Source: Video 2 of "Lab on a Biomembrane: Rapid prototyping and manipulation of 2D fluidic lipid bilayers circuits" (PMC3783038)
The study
The authors use a multifunctional pipette, which delivers solutions to a confined spot (about 50-100 µm) on a glass surface, to deposit and modify artificial phospholipid films. There are no cells. Small lipid vesicles (25-50 nm) are dispensed while a motorised stage moves the substrate.

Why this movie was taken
It accompanies Figure 3 on the writing and eraser tools. Time-lapse confocal recordings of several experiments, opening with a title card: single- and two-component structures (in the figure: loop, linear array, network, pair of overlapping lanes, lane written while switching lipids), then lanes exposed locally to the detergent Triton-X and to new vesicles. The lipid is POPC with one of two fluorescent labels; in the figure POPC-488 is green and POPC-655 purple. Some views may overlay transmitted light, showing the pipette and its confined flow. Figure scale bars are 100 µm; frame interval, exact clip order and movie colours are not stated.

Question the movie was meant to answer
What patterns form as each lipid is delivered, and how does the labelled lipid in them change over time and after local detergent or new vesicles?

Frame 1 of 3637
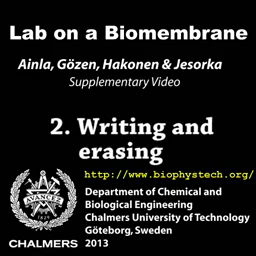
The system is a cell-free model membrane: a film of the phospholipid POPC on glass, carrying one of two fluorescent labels so that the lipid itself can be followed. A multifunctional pipette confines a stream of 25-50 nm vesicles to a spot about 50-100 µm wide while the stage moves the substrate beneath it. From other work on supported membranes, small vesicles adhere to a suitable surface, flatten and rupture, and their patches merge into a continuous film, a monolayer or a bilayer depending on the surface. Because POPC is well above its melting temperature at room temperature, its molecules diffuse sideways; supported phospholipid bilayers on glass gave about 1.4 µm²/s in one study (PMC5214066). A written lane should therefore be a two-dimensional fluid, whose labelled lipids can mix wherever films join, and whose edges may hold or spread according to surface adhesion. Triton-X inserts among lipids and, at high enough concentration, carries them off in mixed micelles, so local detergent should clear film that fresh vesicles might refill.

The experiment will probe this writing, mixing, removal and repair. No membrane is visible yet: the opening card only announces "Writing and erasing", so deposition, fluidity and erasure all remain to be shown.

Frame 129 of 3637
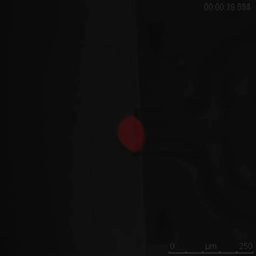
Labelled POPC is now present as a compact pool at the pipette tip, where vesicles are being held against the glass. The pool measures roughly 80 by 110 µm, close to the stated size of the confined spot, and its sharp, rounded edge with no streak leading away suggests that outflow is balanced by suction, so vesicles are recaptured before they can drift off.

The signal cannot yet separate vesicles suspended in this plume from lipid already spread on the surface; probably both contribute. No distinct labelled lane extends from the pool, although the recording clock reads about 20 s, so the stage has carried little or no fresh glass beneath it; part of the pool's elongation could be a lane just starting. The clip is still fading in, so its faintness says nothing about lipid amount. Which of the two labels this is remains unconfirmed.

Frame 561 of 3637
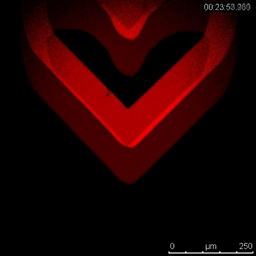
The vesicle spot has written a continuous film in the shape of a heart, and the caption names its lipid as POPC-655. As the stage moved, vesicles adhered to fresh glass and probably ruptured and merged, laying down a lane about 80 µm wide at roughly 1 µm per second. The lane went up one arm, round both lobes and back to its start by about 24 min. Its ends now meet at the lower tip without a visible gap, consistent with fusion, though continuity is not tested.

The edges stay sharp and the oldest arm has not visibly widened, so the film is probably held at its wetting boundary. That arm looked dim near the field edge but, nearer the centre, matches the newer arm, which points to uneven illumination rather than lipid loss. A dark speck persists there, probably an obstruction that lipid cannot fill.

The fainter, shifted heart appears to be a blend of two stage positions, not spreading film.

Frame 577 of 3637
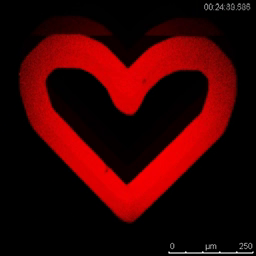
The finished POPC film keeps its shape as a closed heart while the stage carries it through the field. With the whole loop in view, the distance from notch to lower tip is unchanged over about 45 s and no lane visibly spreads, so the fluid lipid is probably pinned by surface adhesion. No lipid pool is recognisable now, and nothing new is being written.

The lane is about 100 µm wide across the tops of the lobes but nearer 80 µm along their sides. This probably reflects an elongated deposition spot, like the 80 by 110 µm pool seen earlier, rather than uneven spreading. Two dark specks travel with the film, which fits defects fixed to the glass.

The lobes brighten as they move inward while the lower tip dims as it moves outward, strengthening the case for uneven illumination rather than lipid loss.

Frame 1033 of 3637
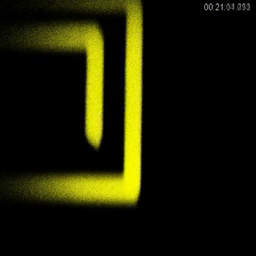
In this new experiment, starting again from bare glass, vesicles are being written into an inward rectangular spiral of POPC film. The pipette's pool sat just off its tip at about 40 s. The stage then drew the lane along the outer turn and into a second turn, whose free end now lies inside the outer corner at 21 min. If the scale matches the heart's, writing runs at roughly 2 µm per second. Before the change of clip, the heart's join showed a faint seam, about 12% dimmer, tracing the older lane's rounded end, so its ends had met without yet becoming uniform.

Unlike the closed heart, the spiral stays separate from its neighbour. The strip of bare glass between turns, about 20-40 µm at its narrowest, remains open beside lipid that is over 15 min old. Lipid diffusion could cover such a distance in that time, so surface adhesion probably pins the edges, although internal fluidity is still untested.

Arms parallel to the pipette axis are about 80 µm wide and perpendicular ones nearer 50 µm, as an elongated deposition spot would give. The nearly square first deposit does not contradict this, because at this writing speed it already included some tens of micrometres of lane. Direction-dependent flow remains possible. The label remains unidentified.

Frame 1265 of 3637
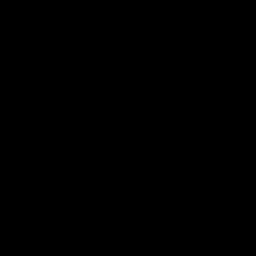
The vesicle stream has finished the spiral, winding POPC inward until, by about 30 min, the last short arm curled back onto the innermost turn. That contact encloses a small rectangle of bare glass and probably links the film into a loop there, although fusion is not tested. Elsewhere the bare strips between turns stay open, even beside lipid nearly 30 min old, further supporting edges pinned by adhesion.

Where the last arm overlaps existing film, its tip is outlined by a modestly stronger signal. When the stage shifted the spiral by about 60 µm, the bright outline moved with the film, so much of it is attached to the glass rather than suspended in the pool. Similar outlines mark ordinary corners, where perpendicular arms are brighter than parallel ones, so overlap is not needed to produce them. Adhering unruptured vesicles are one possible source; label exchange has not yet evened them out. The width difference between arm directions recurs at every turn, favouring flow or tip geometry over local patches of glass.

The whole spiral then brightens together without growing, which fits a display or acquisition change rather than added lipid. The present blank is a break between clips, not erasure by detergent.

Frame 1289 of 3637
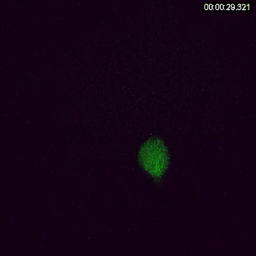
A third experiment begins, with no film in view, as the pipette turns on a vesicle stream carrying the other label, probably POPC-488, judging by the figure's assignment. The pool widens by roughly a fifth between about 18 and 29 s on the clip's clock and lengthens slightly, while staying in place. Outflow has probably not yet settled against suction, so the confined plume is still filling; lipid already spreading over the glass could add to the growth.

The pool is teardrop-shaped rather than rounded, brightest near its narrow end, with a faint extension beyond that end. Vesicles are probably most concentrated there, near an outlet or where the flow converges toward suction. The extension is too short and dim to count as a written lane.

As before, suspended vesicles and deposited film cannot be separated. The other label shows no distinct pool, so any two-component patterning is still to come.

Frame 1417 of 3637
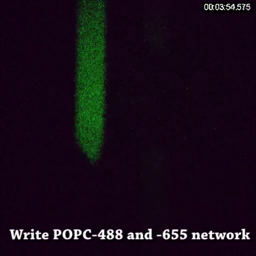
The vesicle stream is now depositing film that can be told apart from the stream itself. As the stage carries fresh glass past, a dimmer, sharp-edged lane, probably POPC-488, trails from the brighter stationary pool, where suspended vesicles probably add to the signal over the film. The lane advances about one lane-width every 30-40 s. Its start keeps the pool's earlier taper, so that faint extension was probably the lane already beginning, rather than flow alone.

A second film end comes in ahead of the pool at about the same speed from 2:55, so it is attached to the glass and was written before this clip. By 3:31 it shows POPC-488 at its tip grading into POPC-655 behind, so it already holds both lipids. The two films were still far apart when last seen together.

By 3:54 the pool is gone, and a lane with that same tapered start sits back in view, about two widths to one side. Delivery has probably been stopped while the stage repositions for a neighbouring lane. The lane keeps its width and edges, showing no spreading over a few minutes. No POPC-655 has yet been written for the captioned two-lipid network, which remains unfinished.

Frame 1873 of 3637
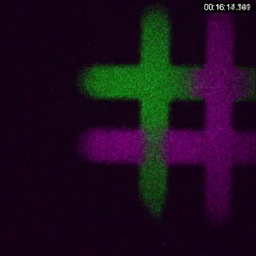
The two lipids now form a connected four-lane network in which label crosses the junctions, the first direct sign in this movie that the film is fluid. The pipette alternated vesicles: a POPC-655 lane beside the first POPC-488 lane, then one crossing lane of each.

At each mixed-label junction the older lane keeps its label. The POPC-655 pool visibly covered the older POPC-488 lane at about 14:23, but after it passed, the junction remained mainly POPC-488. Vesicles therefore adhere mainly to bare glass, and lipid already there probably blocks further deposition. The junction of two POPC-488 lanes is also no brighter than its arms, as expected if the second stream adds little to an existing film.

POPC-655 has since spread perhaps 40 µm into the arms of the first crossing in about 7 min, fitting diffusion at roughly 4 µm²/s. At the newer crossing it encroaches from both sides, leaving a dimmer POPC-488 waist. Outer edges hold, so lipids move within a pinned boundary.

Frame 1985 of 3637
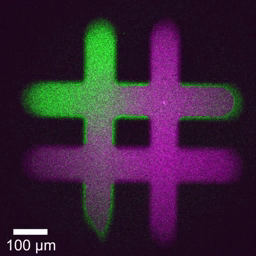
The film's lipids keep interdiffusing through the junctions, and most of the network is now a blended two-dimensional fluid. By 18:53 POPC-655 had closed in on the POPC-488 waist, making it a mixed zone. The scaled view has no clock, but POPC-655 now reaches about 150 µm to the far end of the first crossed lane, and POPC-488 has tinted the neighbouring POPC-655 lane. At a few µm²/s that takes roughly an hour or more, so this is probably a much later image. Its brighter signal may be an acquisition change, so it says nothing about lipid amount. Arms farthest from mixed junctions keep mostly their original label.

A thin POPC-488 rim, widening to a crescent at that lane's end, stays unmixed. It was faintly visible beside the first mixed zone by about 17 min. This edge lipid is probably immobile, perhaps disconnected patches or unruptured vesicles. I should therefore refine "pinned boundary": a fluid core lies inside a non-exchanging margin.

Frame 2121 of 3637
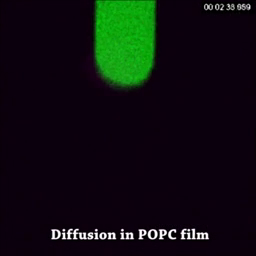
Vesicles are now building the first half of a dedicated diffusion test, a single lane of probably POPC-488. At 42 s their pool is confined against the pipette tip; as the stage carries the glass away, the deposited film lengthens steadily, by about one lane-width every 85 s, through about 2 min. Two brighter patches stay at the tip while the film moves past, supporting the earlier guess that suspended vesicles are densest near the outlets.

By 2:39 those patches are gone and the lane sits further back, its rounded first-written end lying near where the pool had been. The stage has probably reversed, bringing this end under the pipette for a second lipid to join. A barely detectable POPC-655 haze beside it could be that stream starting, but is too faint to be sure.

The lane keeps its width and sharp edges, so adhesion still probably holds the outer boundary. With only one label clearly present, its diffusion cannot yet be seen.

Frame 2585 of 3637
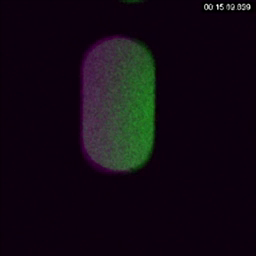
Lipid from two films is mixing by lateral diffusion across their shared side. By 4:41 POPC-655 had been laid along the whole flank of the POPC-488 lane, not joined end to end as I had expected; it begins on the side of the earlier haze, which was probably its stream starting. The interface is already blurred toward the first-written end but still sharp at the other, where a duller patch probably marks vesicles above the lane, so contact progressed that way.

Over the next ten minutes the step relaxes into a smooth gradient, which then decays with a time constant of roughly 10 minutes and is still clear at 15 min. This clip has no scale bar. If lipids move at about 4 µm²/s, as in the network, that decay implies a film about 150 µm wide; a narrower film would mean slower diffusion. POPC-488 dims more than dilution seems to require, so bleaching may contribute.

The outline barely moves. Thin unmixed margins of each label persist, widest at the rounded ends, where a simple sideways channel offset would not put them. This supports an immobile edge around a fluid core.

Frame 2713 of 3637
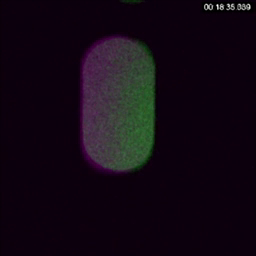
Lipids are still mixing by lateral diffusion across the joined film, but slowly, as expected once the gradient is shallow. Over about 3.5 minutes the POPC-488 flank becomes duller and more blended, with no sudden step, while a weak side-to-side gradient survives. The gradient loses roughly a third of its strength in this time, continuing the same decay of about 10 minutes as before, so one diffusion process still accounts for it.

The middle of the POPC-488 flank stays richest in its own label, while the first-written end is more blended, probably because contact began there and its rounded shape shortens the path across.

The POPC-655 side gains no obvious POPC-488 as the opposite flank dims; if anything, the balance shifts toward POPC-655. Diffusion only redistributes label, so POPC-488 bleaching probably contributes, though an acquisition change is possible.

The outline holds, and the margins remain unmixed, strengthening the case that they do not exchange lipid with the core.

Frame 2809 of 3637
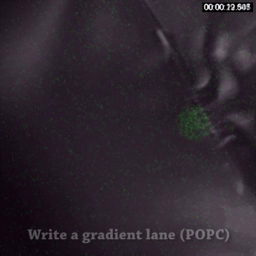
The joined POPC film keeps mixing slowly: over the last two minutes its side-to-side gradient loses about a fifth of its strength, too little to stand out beside the flicker. That is what the earlier decay of about 10 minutes predicts, so lipid is still diffusing through the core. Without a scale bar, the persistence of this gradient cannot by itself say how fast the lipid moves. The unmixed margins stay put.

A new experiment then starts. By about 22 s, vesicles carrying probably POPC-488 form a compact, rounded pool against the pipette tip, with no lane trailing from it and no POPC-655 pool. The caption promises a gradient lane, so the pipette will probably change the vesicle mix while the stage moves, turning a change in time into one along the film. Diffusion should erase such a gradient more slowly the longer it is. Scattered specks cover even the pipette, so they are more likely detector noise than escaping vesicles.

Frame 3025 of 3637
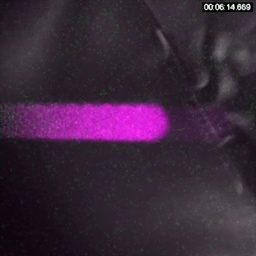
The changing vesicle mixture has been stored in the film as a lengthwise gradient. As the glass moved past, the first deposit stayed POPC-488-rich; by 1:18 the stream was mixed, by 2:19 mainly POPC-655, and later film is richer still, until the lane ends near 6:14. If the lane is about 100 µm wide, the blend spans several hundred micrometres. At about 4 µm²/s, the rate fitting the network, lipids spread only about 50 µm in five minutes, so the long ramp mostly records delivery; diffusion softens only its local steps.

The lane advances unevenly and its side is regularly scalloped, because the stage moved in steps of about half a lane-width, one roughly every 35 s. Those scallops persist, as expected for adhesion-pinned edges.

The rounded end remains bright after moving clear of the pipette, so most of this signal is on the glass. A faint POPC-655 band bridges it to the tip and runs on over the pipette; it is probably a blend of two stage positions, though residual vesicles as the stream shuts down could add to it.

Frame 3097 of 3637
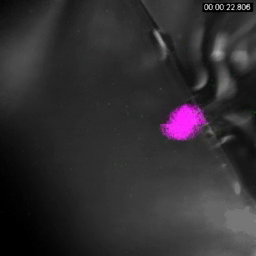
The finished gradient film holds its lengthwise composition, now seen whole against a scale: about 600 µm long and 100 µm wide, from a POPC-488-rich end through a blend of roughly 250-300 µm to POPC-655. The width confirms my assumed value. At about 4 µm²/s, diffusion along this length would need two to three hours to level it substantially. The scallops persist, about 50 µm apart. The faint POPC-655 band beyond the lane's end is no longer visible, and its far end matches where the lane's end now lies, so it was probably a blend into this view rather than sparse film. The final dimming is a fade between clips.

In a new experiment, the pipette delivers vesicles carrying POPC-655 alone, forming a pool about 100 µm across at its tip. A straight step offsets the pool's lower half away from the tip by about 20 µm. The stage probably stepped mid-scan, suggesting that some lipid is already attached to the glass; a sudden flow change could also do this. No detergent effect is visible yet.

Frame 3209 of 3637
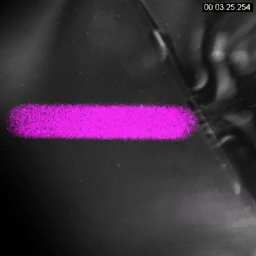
The vesicle stream has written a single POPC-655 lane, the film that the caption says will be erased and rewritten. As the stage carried glass away from the tip, the first-deposited end travelled steadily outward in the same direction as the pool's earlier offset, supporting a stage step with lipid already attached. If the lane is about 100 µm wide, it grew to roughly 550 µm in 3 min, averaging about 2.5 µm per second. Its width and sides hold, fitting adhesion-pinned edges.

The newest end stayed at the tip during writing, but by 3:25 it has drawn back slightly and become dimmer at its margin. Vesicle delivery is probably stopping, leaving mainly attached film. The oldest end dims toward the field edge; uneven illumination probably explains this, though bleaching could add to it. The detergent has no recognisable effect yet: there is no gap in the lane. A faint haze away from the lane may be a blend into the next view rather than escaping lipid.

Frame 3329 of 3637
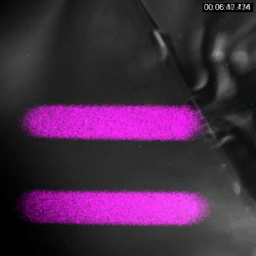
The vesicle stream is now writing a second, parallel POPC-655 lane, so the target is not the single lane I described. The earlier haze was a blend to the finished lane's new position rather than escaping lipid. By 3:57 the stage has brought that lane's first-deposited end back beside the tip, and a fresh pool lies about 250 µm away, centre to centre. Both films then move together, while the new one lengthens at about 2.5 µm per second to roughly 530 µm, nearly matching the first at 550 µm.

The first lane keeps its length and width, and about 150 µm of bare glass still separates the two films. They are probably independent reservoirs that cannot exchange lipid. The first lane's oldest end brightened again on returning inward, so its earlier dimming was mainly uneven illumination. The latest dimming affects old and new film together, favouring a focus, acquisition or display change over lipid loss. The detergent has made no gap yet.

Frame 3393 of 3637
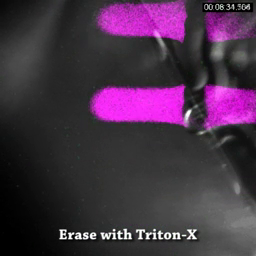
Triton-X is now dissolving the film locally, cutting a gap about 60 µm wide through the newer POPC-655 lane between about 7:13 and 7:58, then nearly through the older one by 8:34. A refractile drop appears at the tip at the first contact and matches the gap's width, so it is probably the confined detergent stream. At about 5 µm per second of stage travel, each patch is exposed for only 10-15 s. Lipid probably leaves as mixed micelles that suction recaptures, since no labelled plume escapes.

Beside each cut, both lanes flare outward by about a quarter of their width, and the newer lane had already begun to bulge before it was severed. Dilute detergent at the spot's margin probably inserts into the film, expanding it and loosening its edge; displaced lipid or outflow could contribute. My "pinned" boundary therefore holds for untreated film only. The newer lane's gap and flare persist after the detergent moves on, so the remaining lipid does not visibly refill the gap.

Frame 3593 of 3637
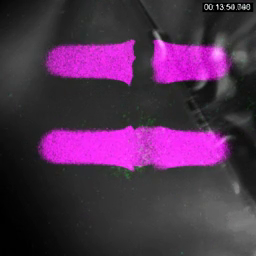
Fresh vesicles have repaired the older lane, and lipid is now diffusing across the patch. By 9:22 POPC-488 fills most of the cut, and the caption finally ties this signal to that label. The deposit largely takes the gap's shape, again suggesting that vesicles adhere to exposed glass more readily than to existing film. The glass therefore remains usable after Triton-X.

POPC-655 enters first from the side nearer the pipette, while a thin dark seam still separates the other. By 10:15 both borders blur; by about 12-13 min POPC-655 spans the patch, leaving only a duller mixed band at 13:50. Crossing about 30 µm from each side in 3-4 min fits the few µm²/s seen in the network, so patch and lane are one continuous fluid. This is only a rough check, because the lane's POPC-655 signal is close to saturation and may mask remaining POPC-488.

The newer lane, given no vesicles, stays open as an internal control. The flares persist too, so detergent left a lasting spread rather than transient swelling. POPC-488 specks outside the gap's mouths are probably stuck vesicles or disconnected patches.

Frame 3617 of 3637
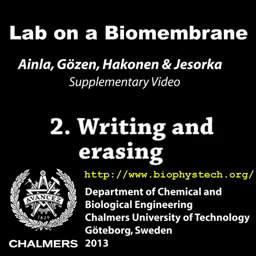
The repaired lane shows no change beyond flicker in its last 13 s, to 14:03, when the membrane recording ends. That is expected: at about 4 µm²/s, lipids spread only about 10 µm in that time. The duller mixed band still marks the patch, so exchange with the lane is incomplete. POPC-488 specks remain just outside its mouths, fitting stuck lipid. The newer lane's cut has now stayed open for about 6 min with its flares intact, so its film does not creep back over exposed glass at a visible rate. The blank and closing card are editing, not erasure.

Taken together, the movie shows POPC films that hold their outlines while lipid mixes inside them, and that detergent can cut and fresh vesicles refill. Vesicle rupture, micelle formation and film thickness remain inferred. The diffusion values are rough, since bleaching and display changes affect the labels, and only the network and gradient views carry both labels and a scale.

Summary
The system is a cell-free POPC film. A pipette holds vesicles over a small spot of glass, where they adhere and probably rupture and merge, while the moving stage draws the film into lanes. Times are from each clip's own clock. A heart closed by about 24 min and a spiral by about 30 min; both kept their outlines, probably pinned by adhesion. In the four-lane network, POPC-655 spread through mixed junctions by about 17-19 min at roughly 4 µm²/s, showing that the film is fluid. Two lanes joined along their sides by 4:41 then blended, their gradient decaying over roughly 10 minutes but still visible near 20 min. Changing the vesicle mixture stored a lengthwise gradient by 6:14, too long for diffusion to level quickly. Finally, Triton-X cut two POPC-655 lanes between about 7:13 and 8:34, probably carrying lipid off in micelles. POPC-488 vesicles filled the older cut by 9:22, and lane lipid had mixed across it by 12-13 min. The unrefilled cut stayed open to 14:03.

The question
The movie answers the pattern question clearly: each stream leaves film along its path, as a heart (frame 561), spiral (1265), network (1873), paired lanes (2585) or gradient (3025-3097). It also clearly shows label mixing where films join, within nearly fixed outlines (1873-1985, 2585-2809). Local detergent opens gaps (3393); new vesicles refill one, after which label exchanges with the lane (3593-3617). The mechanism is answered only partly. Vesicle rupture, micelles and film thickness are not visible. Diffusion values are rough, because of bleaching, uneven illumination, display changes and the missing scale bar on the paired lanes. There is one repair, with one unrefilled cut for comparison.

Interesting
First, thin lane margins keep their original label while the core mixes (frames 1985, 2585-2809). They could be disconnected patches, unruptured vesicles or strongly adhering lipid. I am fairly sure of the margin, unsure of its cause. Bleaching spots in margin and core and comparing recovery, with high-resolution imaging, would test this.

Second, lanes flare beside detergent cuts, and the flares and open gap persist (3393-3617). Sublytic Triton-X may expand the film or loosen its edge, though outflow could push lipid aside. In other work, intermediate Triton X-100 doses first added mass to a supported bilayer and then dissolved it (PMC8775805), which fits insertion before removal. The flare is clear, its cause uncertain. Stepping detergent dose at constant flow, with a buffer-only control, would separate these.

Third, a second stream crossing existing film leaves the older label dominant at the junction (1873). Covered glass may block further deposition, making writing self-limiting; I am moderately confident. The block may depend on the lipid, because the study's deposition video is captioned as showing DOTAP fusing into a POPC film. Measuring total lipid with a shared third label, or height by atomic force microscopy, at junctions and on single lanes would test it.

